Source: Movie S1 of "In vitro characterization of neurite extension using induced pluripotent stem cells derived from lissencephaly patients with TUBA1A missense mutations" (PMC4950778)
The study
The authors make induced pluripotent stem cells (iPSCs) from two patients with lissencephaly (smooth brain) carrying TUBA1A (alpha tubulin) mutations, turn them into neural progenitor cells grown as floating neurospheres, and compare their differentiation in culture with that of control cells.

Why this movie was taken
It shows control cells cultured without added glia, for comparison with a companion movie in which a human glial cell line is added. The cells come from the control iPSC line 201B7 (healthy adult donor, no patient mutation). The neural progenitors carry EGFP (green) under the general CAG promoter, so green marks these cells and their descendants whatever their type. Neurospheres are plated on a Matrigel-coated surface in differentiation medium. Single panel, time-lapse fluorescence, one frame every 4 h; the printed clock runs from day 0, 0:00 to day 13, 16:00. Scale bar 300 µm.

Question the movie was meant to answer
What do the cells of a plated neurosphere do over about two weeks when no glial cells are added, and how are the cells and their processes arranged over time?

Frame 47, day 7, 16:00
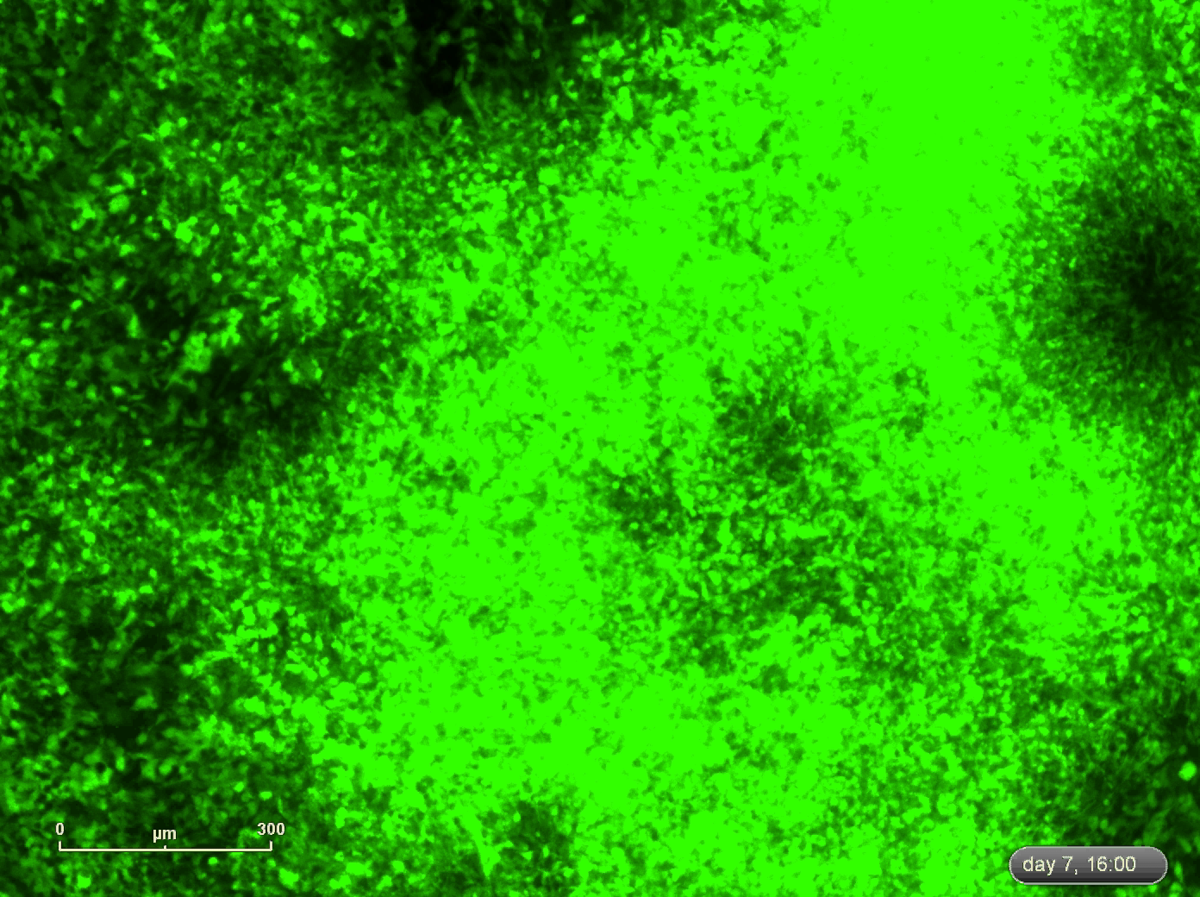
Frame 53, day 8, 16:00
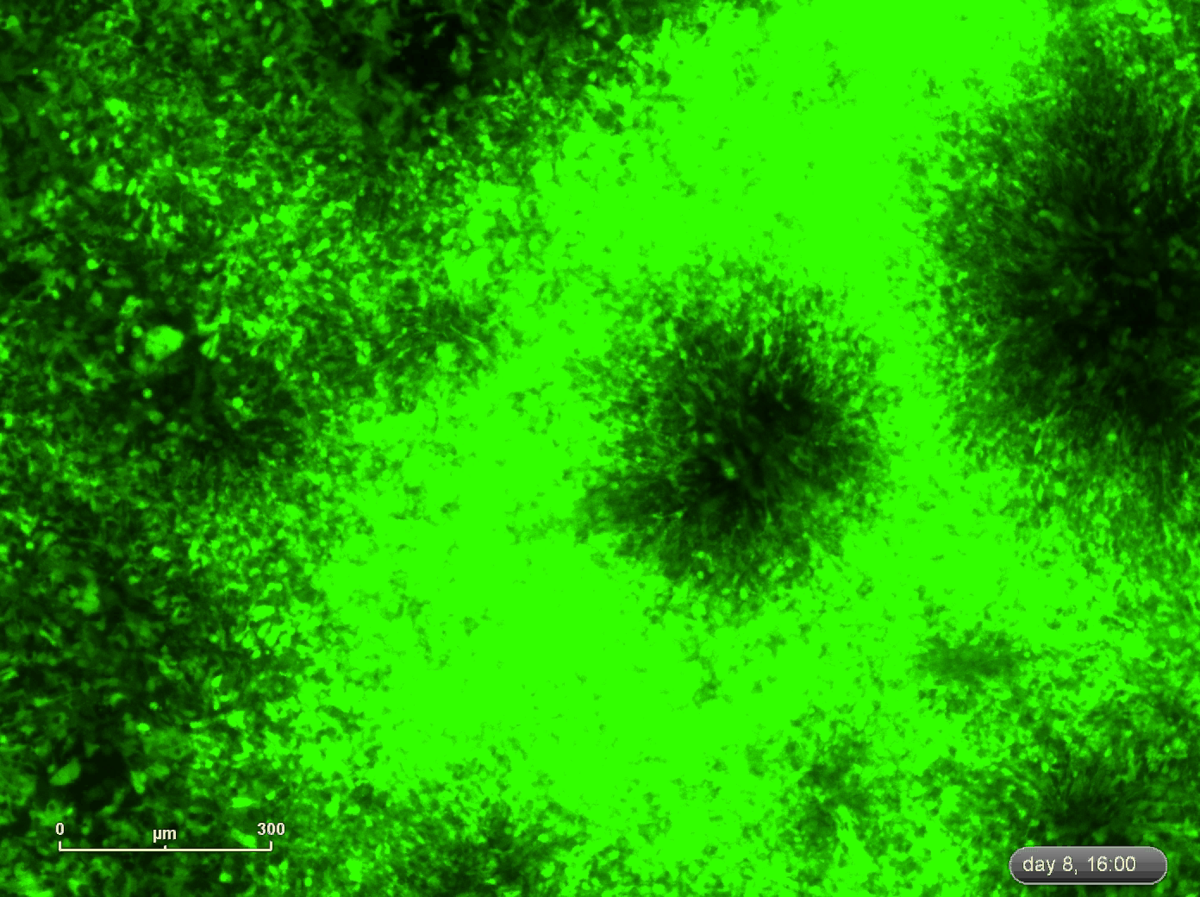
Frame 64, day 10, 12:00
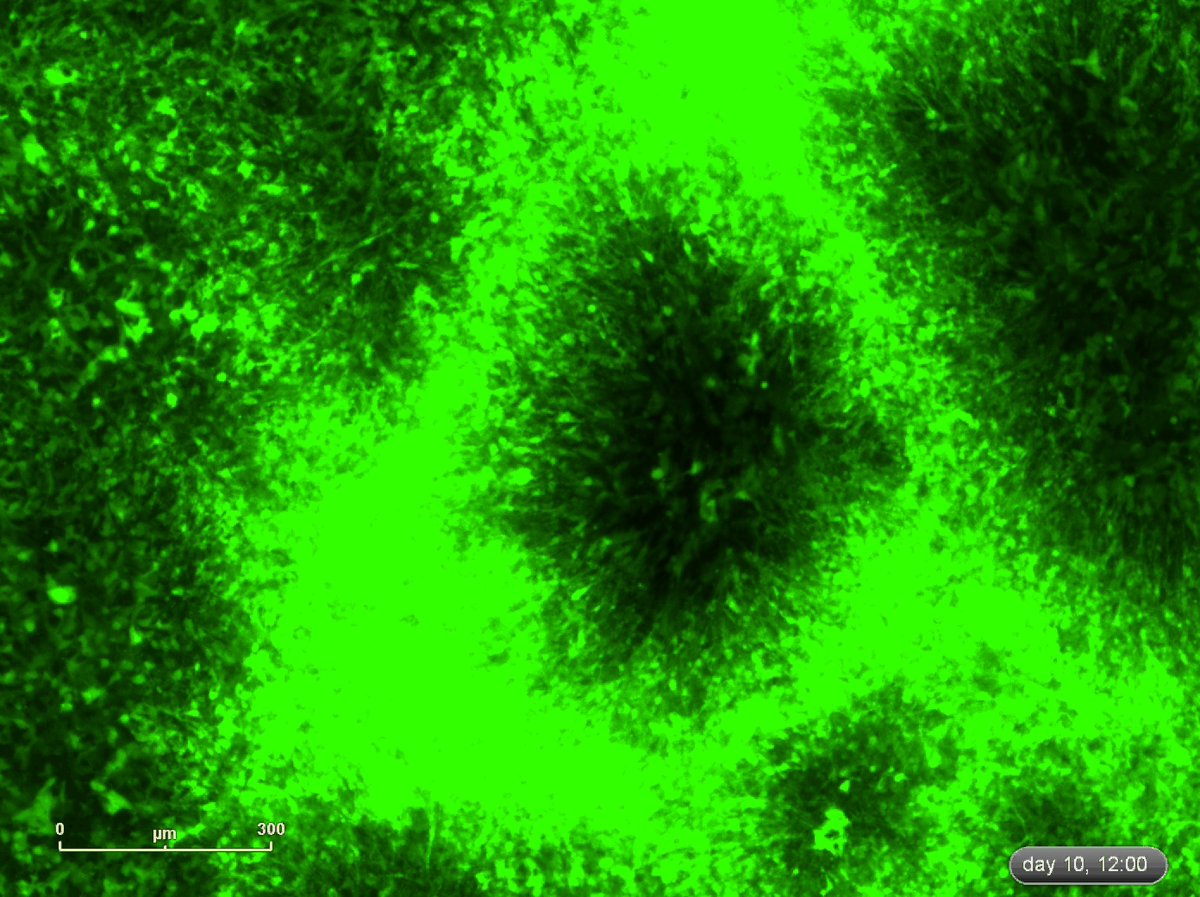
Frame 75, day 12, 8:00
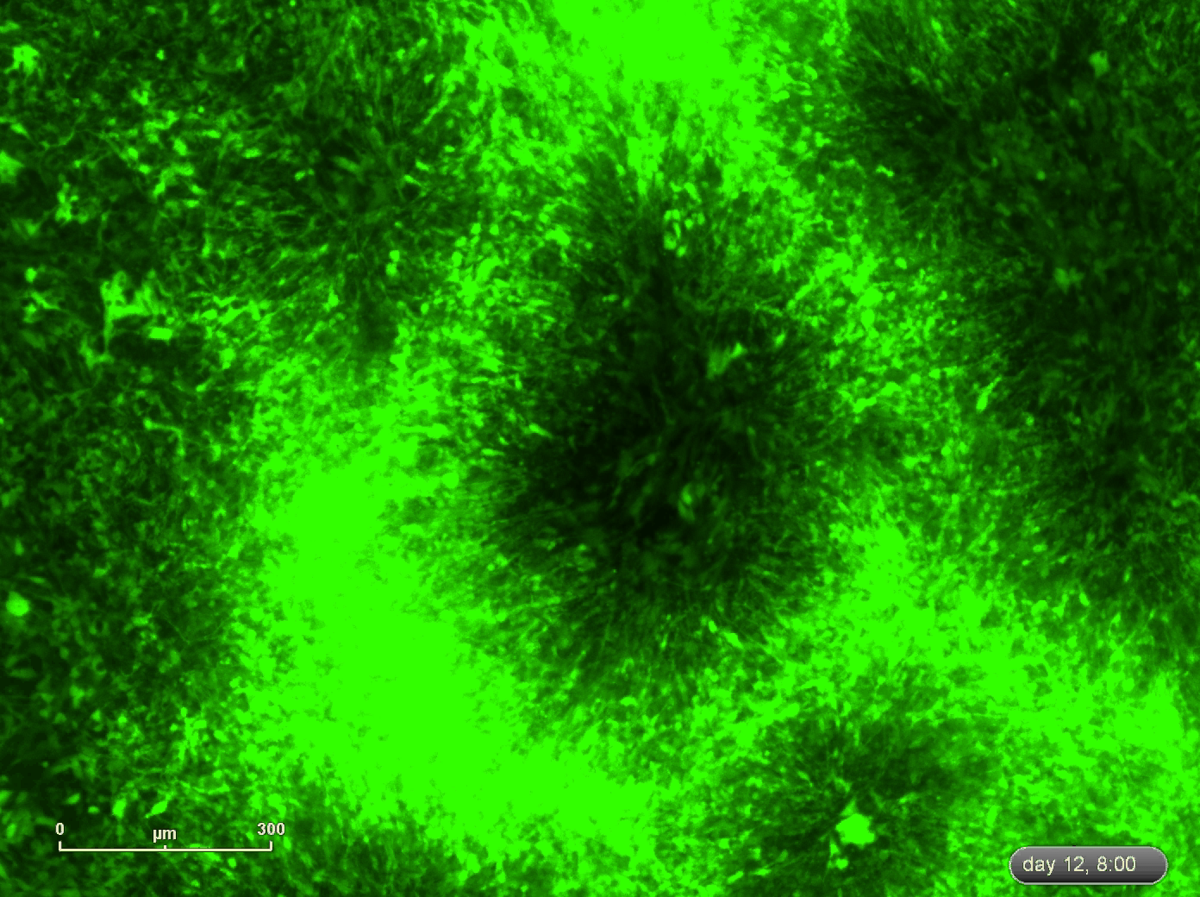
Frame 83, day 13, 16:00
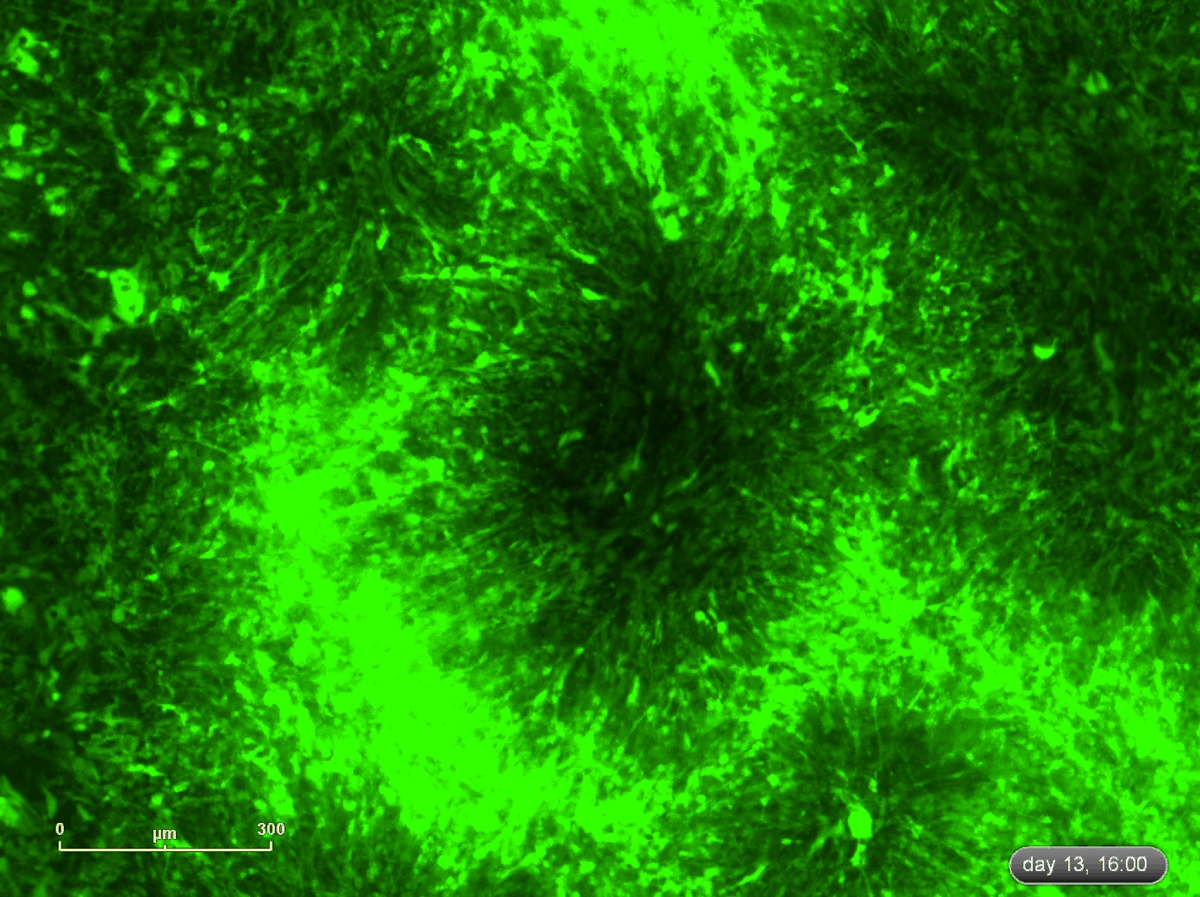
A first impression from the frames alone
Cells align as radial asters around places the colony is emptying, not places it is filling. Seen: each main basin becomes surrounded by strands and elongated cells pointing at its centre, while the thick tissue sits in the ridges between basins. Known: in published work on neural progenitor monolayers, cells collect at comet-like orientation defects and leave three-fold ones, and a free edge under tension often carries cells aligned along the edge. Inference: a full radial aster that is poor in cells is an unexpected pairing of orientation and density. It could mean outward crawling along radial tracks, a sheet stretched radially as it retracts, or radial-glia-like cells pinned at the centre. The background and notes describe the alignment but do not explain why density and orientation pair this way round.

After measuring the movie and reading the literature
Cells form spokes around hollows in neural tissue
In one culture of human neural progenitors, cells and fibres around three dim hollows that opened in the thick tissue came to point inward like spokes, but what makes the hollows or turns the cells was not established.

Two neurospheres of control human neural progenitors, without added glia, flatten into one thick sheet, which in the second week breaks into bright ridges around dim hollows. The first reader noticed spokes pointing into the hollows. What cannot be tested comes first: the ridges are saturated and there is no nuclear label, so hollows are shown to be dim, not empty; no force, drug or marker data exist; and this is one field.

Spokes are seen in 3 of 3 named hollows. Against random centres placed away from them, the main hollow beats every control in 10 of 11 sampled frames from 52, the right one in 9 of 12 from 49, and the small one in 6 of 6 from 67 but in none of four earlier frames. A dark bowl of random texture does not imitate this. The main hollow is a spoked ring around a disordered core. Its order is absent at frames 46-49 and appears at 52-55, with or after dimming.

Equal brightness elsewhere usually lacks the order: the outer flank of the same ridge and the spreading edge in frames 14-25 score about zero, against 0.19-0.46 in the two large hollows. Three results cut the other way. The edge was briefly ordered at frame 5 (0.48); the small hollow failed this test until frame 70; and blind dim spots at upper left scored only 0.00-0.11. So neither dimness nor being a hollow is sufficient.

The cause is open. The rim of darkness widens, and trackable texture expands from the main hollow in 6 of 6 frame pairs, but its rate (1.46) lies within the range of 12 control centres (up to 1.48), and is about a quarter of what the moving rim needs. I therefore withdraw flow as evidence for retraction. Best supported is a geometric reading: processes lie perpendicular to the rim of a clearing, and a closed rim makes spokes. Whether they are drawn out by a retreating sheet or grow in is nearly even.

The paper shows fibres radiating from dense control masses by day 12 and calls the early glia-free spread disordered; I found no hollows there. Four other movies gave no measurable repeat, but none is a fair test. The nearest opened paper has muscle sheets opening holes and retreating into masses with radial rims; bacteria form asters around closing gaps. What remains new is a neural example in three hollows of one culture.

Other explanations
1) Outgrowth without stretching (about 35%, inside the 75%). FOR: S2 fibres radiate from the mass (0.43 at f20, 0.77-0.79 later); Fig 3j-k show fibres radiating from dense control masses; at f58, where slope and centre directions disagree, slope wins (0.47 vs 0.10). AGAINST: outer flank of the same ridge is unordered, though already populated; where the two directions disagree the centre wins in 7 of 8 frames (f61-83).
2) Crawling outward on radial tracks (about 10%). FOR: one outward streak on a ray. AGAINST: inward streaks too; no net flow above controls.
3) Central pinning by radial-glia-like cells or a rosette (about 5%). AGAINST in the main basin: disordered core. Open for the small basin, which has a bright clump at its centre.
4) Artefact of shading, saturation or display (about 3%): synthetic bowl 0.16 at most. Dimming by EGFP loss instead of cell loss is not excluded.
The rest, about 7%, is unknown.

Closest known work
Nearest: PMC10008632 (opened). Smooth muscle sheets open holes by contractility and retract into aggregates with radially outward-pointing cells at the rim. Same: hole, retreat into thick masses, cells perpendicular to the mass edge. Differs: muscle; hole interior not described as an aster. LEFT AS NEW: spokes around hollows in a human neural progenitor culture, measured in three hollows of one field.
PMC8963879 (opened): bacteria around a closed empty area form radial +1 asters, measured with the same order parameter; gap closes with inward flow, whereas here it opens.
PMC8478414 (opened): contractile fibroblast islands align radially at the outer rim without directed migration.
PMC10372565 (opened): fibroblasts denser at imposed +1, sparser at -1; cites Kawaguchi 2017 on neural progenitors (not opened). Opposite pairing.
PMC8337086 (opened): half-integer defects in mesothelium with inward or outward flow and density change.
PMC3222678 (opened): neurons on Matrigel cluster, joined by straight fascicles thought to be under tension.
PMC2951355 (opened): plated human neurospheres yield radial glia with processes over 100 µm; hollows not found in the passages read.
PMC13469578 (abstract only): model of spontaneous hole formation.

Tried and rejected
Shading artefact: rejected. Low brightness alone as the cause: not supported, nor do all dim hollows show spokes. Perpendicular-to-any-dense-edge rule: fails on the outer left flank. Point aster: rejected, core disordered. Start at frame 43: rejected for the main basin. Radial expansion as proof of retraction: withdrawn, as 12 control centres reach 1.48 against 1.46. First null overlapped the asters and was replaced. Undrifted flow was noisy from stage jumps of up to about 13 px. Movies S2-S5: no measurable repeat.

